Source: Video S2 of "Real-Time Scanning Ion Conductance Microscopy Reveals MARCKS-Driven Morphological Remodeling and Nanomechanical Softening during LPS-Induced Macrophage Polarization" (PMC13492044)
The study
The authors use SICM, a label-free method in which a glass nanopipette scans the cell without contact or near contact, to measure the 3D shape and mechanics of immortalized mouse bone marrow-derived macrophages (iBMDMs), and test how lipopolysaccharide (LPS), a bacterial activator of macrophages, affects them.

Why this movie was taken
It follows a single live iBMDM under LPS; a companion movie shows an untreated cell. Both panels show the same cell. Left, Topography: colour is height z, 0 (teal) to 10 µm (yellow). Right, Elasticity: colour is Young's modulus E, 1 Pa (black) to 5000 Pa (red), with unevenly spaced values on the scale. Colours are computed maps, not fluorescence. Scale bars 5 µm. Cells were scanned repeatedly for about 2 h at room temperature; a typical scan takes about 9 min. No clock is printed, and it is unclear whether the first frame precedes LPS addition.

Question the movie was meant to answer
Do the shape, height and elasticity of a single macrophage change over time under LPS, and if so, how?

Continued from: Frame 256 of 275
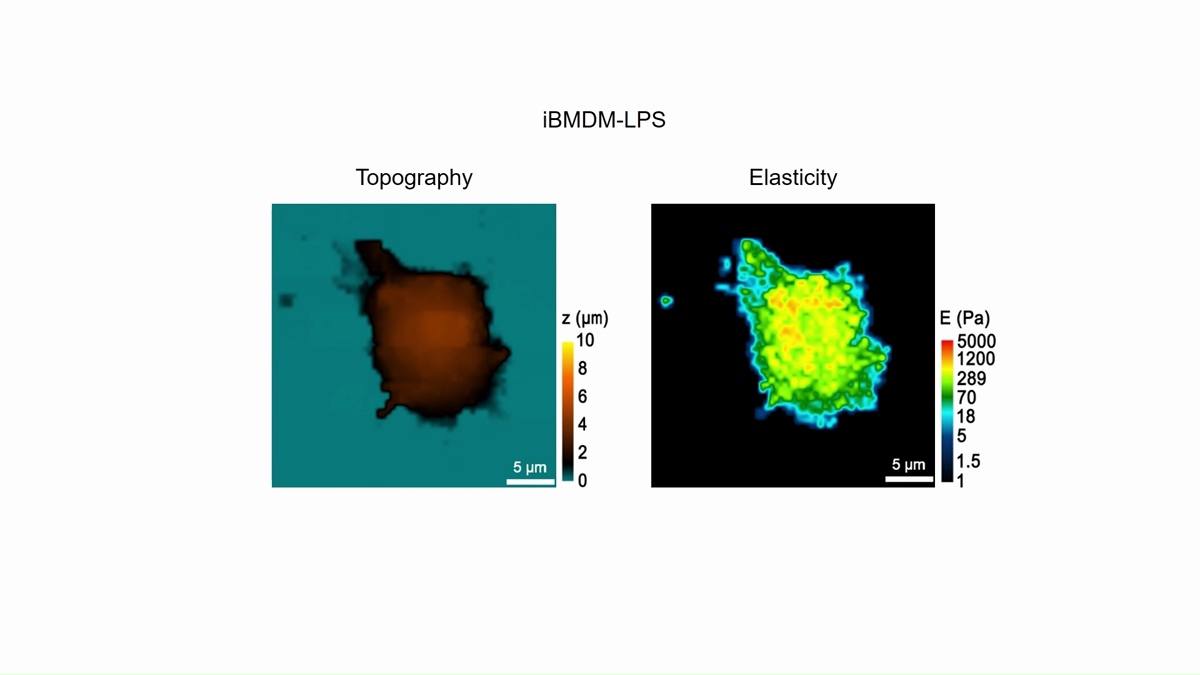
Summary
This macrophage continually remodels its shape as actin assembly pushes out ruffles and processes, adhesions hold some of them, and actomyosin contraction withdraws the rest; these mechanisms are inferred, since no molecule is labelled. Times are estimates, assuming about 9 min per scan. For roughly the first 40–50 min (frames 1–81) the cell stayed a compact dome about 14 µm wide and 8–9 µm high, with short-lived protrusions. Around 50–55 min (frame 121) it elongated and became lower. By about 60–75 min (frames 141–161) it put out margins around most of its edge, crawled a few micrometres and spread, its footprint growing from about 150 to 210 µm² as its height fell to 6–7 µm. It then probed from changing corners (frames 181–201, about 80–90 min) and gave back only part of the footprint. Near the end (frame 256, about 115 min) its body moved away from one anchored process. Meanwhile the core softened with fluctuations, from about 1.4–2 kPa in the first three scans to about 0.4–0.8 kPa in the last five. The centre remained stiffer than the margin throughout.

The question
Yes for this cell: shape, height and elasticity all changed. Frames 1 and 81 show a tall, compact cell, frame 161 a lower, spread one, and frame 241 still has about a quarter more footprint than the start. The last scan's further drop in height is doubtful, because a debris speck also reads less than half as high. Elasticity fluctuated but fell overall, in both core and margin, and the area stiffer than 1 kPa went from about 40 µm² to almost none. The untreated cell in the companion movie also kept making short-lived protrusions, so those are not a sign of LPS. Over a similar run of scans, however, it stayed a dome about 9 µm high with no lasting footprint growth, and its core stayed around 1.4–3 kPa with no downward trend. The contrast fits an LPS effect on spreading and softening, but one cell per condition, an uncertain addition time and possible instrument drift leave the cause unproven.

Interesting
First, the macrophage flattened without clear loss of volume. Integrated height gives roughly 800–1100 µm³ in every scan before the last, so spreading mainly redistributed the cell. The apparent halving in the last scan is probably mostly a height-measurement change. Confidence is moderate. A volume dye and a fixed height standard in each scan would test it.

Second, softening accompanied spreading but not step by step: the core held near 1 kPa while the footprint first grew, then fell afterwards. A thinner cell should read stiffer from substrate influence, so flattening alone is an unlikely cause. Lower cortical tension could explain it, as could nuclear softening, which LPS causes in other macrophages (PMC10570371), though whether it does so this quickly is unknown. Confidence is moderate for the fall and low for the mechanism. Actin and nuclear labels during SICM, with myosin inhibition, could separate them.

Third, most protrusions vanished within one or two scans, but the late flap kept its end nearly fixed while the body moved away. Adhesion may select which protrusions last. Confidence is moderate for the behaviour and low for the mechanism. Faster scans with labelled paxillin and actin, compared with and without LPS, would test it.

